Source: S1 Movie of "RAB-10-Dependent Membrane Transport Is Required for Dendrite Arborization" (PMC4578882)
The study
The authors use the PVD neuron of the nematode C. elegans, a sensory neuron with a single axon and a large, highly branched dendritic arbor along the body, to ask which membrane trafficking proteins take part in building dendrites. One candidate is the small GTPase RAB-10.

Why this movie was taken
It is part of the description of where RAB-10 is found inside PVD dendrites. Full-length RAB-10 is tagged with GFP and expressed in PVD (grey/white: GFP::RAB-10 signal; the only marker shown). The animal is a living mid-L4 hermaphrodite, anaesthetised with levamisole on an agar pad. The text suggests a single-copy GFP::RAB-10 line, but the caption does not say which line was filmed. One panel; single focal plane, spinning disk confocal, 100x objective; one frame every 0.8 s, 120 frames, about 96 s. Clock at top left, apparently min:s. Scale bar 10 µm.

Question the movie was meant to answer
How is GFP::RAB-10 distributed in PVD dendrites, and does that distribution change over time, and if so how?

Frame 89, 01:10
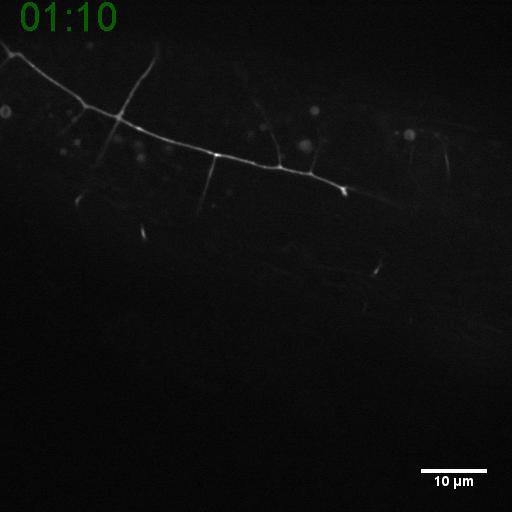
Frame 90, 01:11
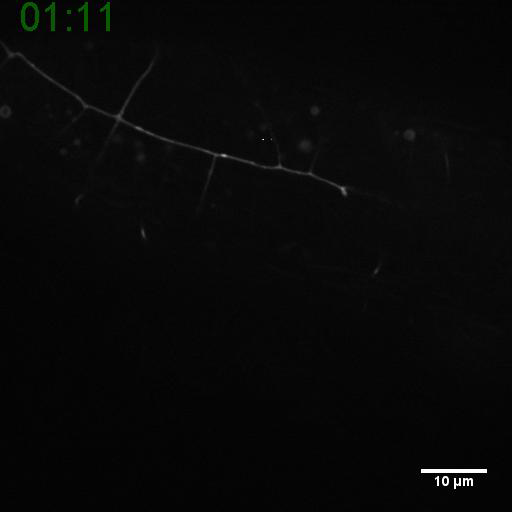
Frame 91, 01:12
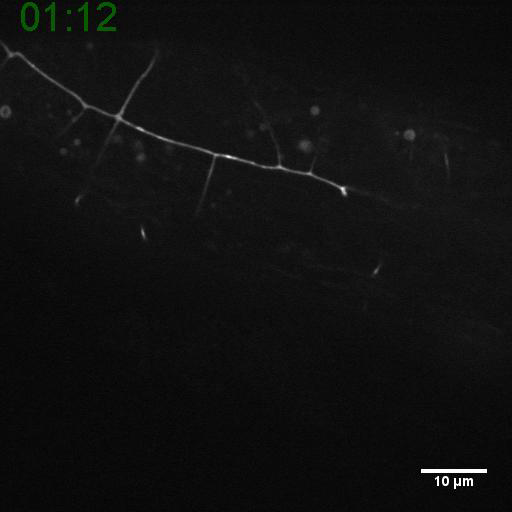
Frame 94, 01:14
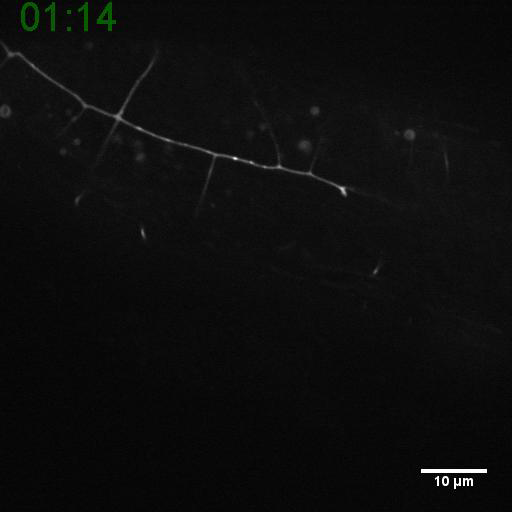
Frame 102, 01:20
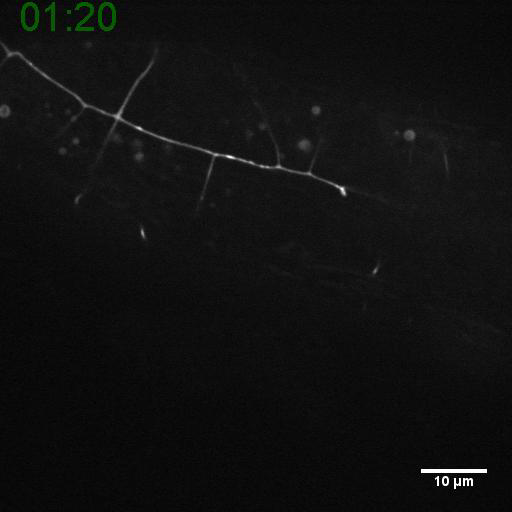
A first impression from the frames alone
The brightest carrier stops a long run, shuffles for about 10 s, then reverses through the branch point and parks on its other side. After running from the first visible branch point, the carrier stalls about 3 µm past the mid-dendrite branch, moves back and forth over about 1 µm, slides back through the branch by 01:28 and sits about 1 to 1.5 µm on the other side until the end. Shuffling before an outright reversal is what a changing balance of opposing motors would give, and a fixed tether cannot explain it. The final position, beside a branch base, could be a staging site for membrane delivery, but that is speculative.

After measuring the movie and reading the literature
A dendrite cargo pauses, then reverses past a branch
In one living worm neuron, one RAB-10-labelled cargo (the brightest) ran about 35 micrometres along the main dendrite, jittered for about 12 seconds just past a side branch, then backed up through it and stopped about 1 micrometre beyond; what caused this was not tested.

The cause of the reversal is untested: there is no motor, microtubule or actin label, no perturbation and no second movie. The branch-base staging idea could be tested, and the test came out against it.

What is seen is one event, in 1 of 8 well-supported moving carriers in one animal. The brightest GFP::RAB-10 carrier runs 35 µm at 1.28 µm/s, passes the mid-dendrite branch at frame 88 and stalls 2.8 µm beyond it for about 11-12 s. It wanders over 1.3 µm (SD 0.33 µm), while a still punctum varies by 0.025 µm and the branch base by 0.015 µm. It then backs up 3.6 µm at 0.73 µm/s, crosses the branch at about 01:28 and stops about 1 µm on the other side. Brightness is steady from the end of the run through the reversal and the stall site empties, so it is the same carrier as far as 0.8 s sampling can tell. A second possible reversal elsewhere may be two carriers crossing.

A switch between opposing motors is the best reading, at about 60%. Forward and reverse speeds resemble those of other carriers going the same way (5 rightward at 0.95-1.43 µm/s, 2 leftward at 0.38-0.61 µm/s), and vesicles with both motors behave this way in vitro. A pause at a microtubule end followed by a change of track remains open, as does a temporary hold by actin. Against reading the shuffle as the lead-in to reversal, the carrier is almost still for about 3 s before it leaves, and another punctum shuffles as much without visibly reversing.

Sixteen stationary episodes lie a median 3.1 µm from the nearest branch, against 2.6 µm for random positions (P=0.71). Nine other detector settings agree (P 0.50-0.95). A stop as close as this one has a 21% chance, and only about 5 s of it is filmed.

The source paper says RAB-10 vesicles move both ways. The figures I opened are stills, counts, morphology and a cartoon. Other particles in PVD dendrites are already known to reverse, so what is left as new is one measured RAB-10 trajectory: a clean example of a familiar behaviour.

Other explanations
(1) Pause at a microtubule end or obstacle, then reattachment to an oppositely oriented microtubule, no tug-of-war: about 28%. For: in C. elegans axons most synaptic-vesicle pauses are at microtubule ends and those authors argue against tug-of-war (PMC7873188); PVD microtubule polarity is not fully uniform (PMC4669152). Against, weakly: one motor type on mixed tracks should give similar speeds both ways, which was not seen. Two faint spots appear to pass the site without stopping (about frames 43-45 and 108-112), but the first does not clearly beat control lines (3 of 16 equalled it), nor does the second (3 of 32), and they may use other tracks.
(2) Temporary actin/myosin hold, then a run: about 7%. For: dendritic organelles stall at actin patches, and kinesin-driven peroxisomes do so without tug-of-war (PMC6669925). Against: a rigid tether does not allow 1.3 µm of wandering; a loose or temporary one is not excluded, so the first reader's 'a fixed tether cannot explain it' holds only for a rigid one.
(3) Two carriers swapped: under 5%. Intensity, continuity and the emptied site argue against it, within 0.8 s sampling.
(4) Drift, focus or display scaling: under 1% for the displacement.
(5) The stop caused by meeting an oncoming carrier near frame 113: that carrier is well supported (0 of 32 control lines equal it), but one coincidence cannot show cause; this concerns the stop, not the reversal.

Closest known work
NEAREST: PMC8364092 (opened, passages): RNA-binding protein particles in PVD dendrites, runs at 0.68-0.87 µm/s, 37-65% of directed particles bidirectional, a reversal shown. Same neuron and behaviour; different cargo. 
PMC10662051 (opened, passages): dynein + kinesin-3 vesicles run, pause, reverse; in vitro, no RAB-10. 
PMC4669152 (opened, passages): RAB-10 proposed to balance kinesin-1 and dynein in PVD; genetics and EBP-2 comets, no single RAB-10 carrier tracking in passages read. 
PMC7873188 (opened, passages): pauses at microtubule ends in C. elegans axons. 
PMC6669925 (opened, passages): actin patches stall dendritic cargo. 
PMC7067398 (opened, passages): Rab5/Wnt-protein puncta at Drosophila branch points. 
PMC12937800 (abstract only): pauses as motor-driven states. 
LEFT AS NEW: only the measured trajectory of one RAB-10 carrier.

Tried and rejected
First registration and trace failed; a call with an unsupported argument failed; both replaced in a check. Branch clustering: not found, in 1 + 9 settings; the detector of a check does find the known stall (frames 92-110). In the carrier census, segments A, A2, B, D, I, L, M and one early rightward line did not beat all control lines and were not counted; J gave no valid score. Straight lines miss uneven runs, so 8 is a minimum. Puncta at s about 253 and 266 were not usable as controls (SD 0.67, 0.66 µm: peak-picking jumped and early registration is poor). Elongation before reversal: width peaks at frame 102 (sigma 2.9 px), five frames before departure, perhaps overlap; not counted. A neighbour punctum shifting left (s 255 to 247) at frames 107-109 as the carrier departs: one coincidence, ambiguous tracking.

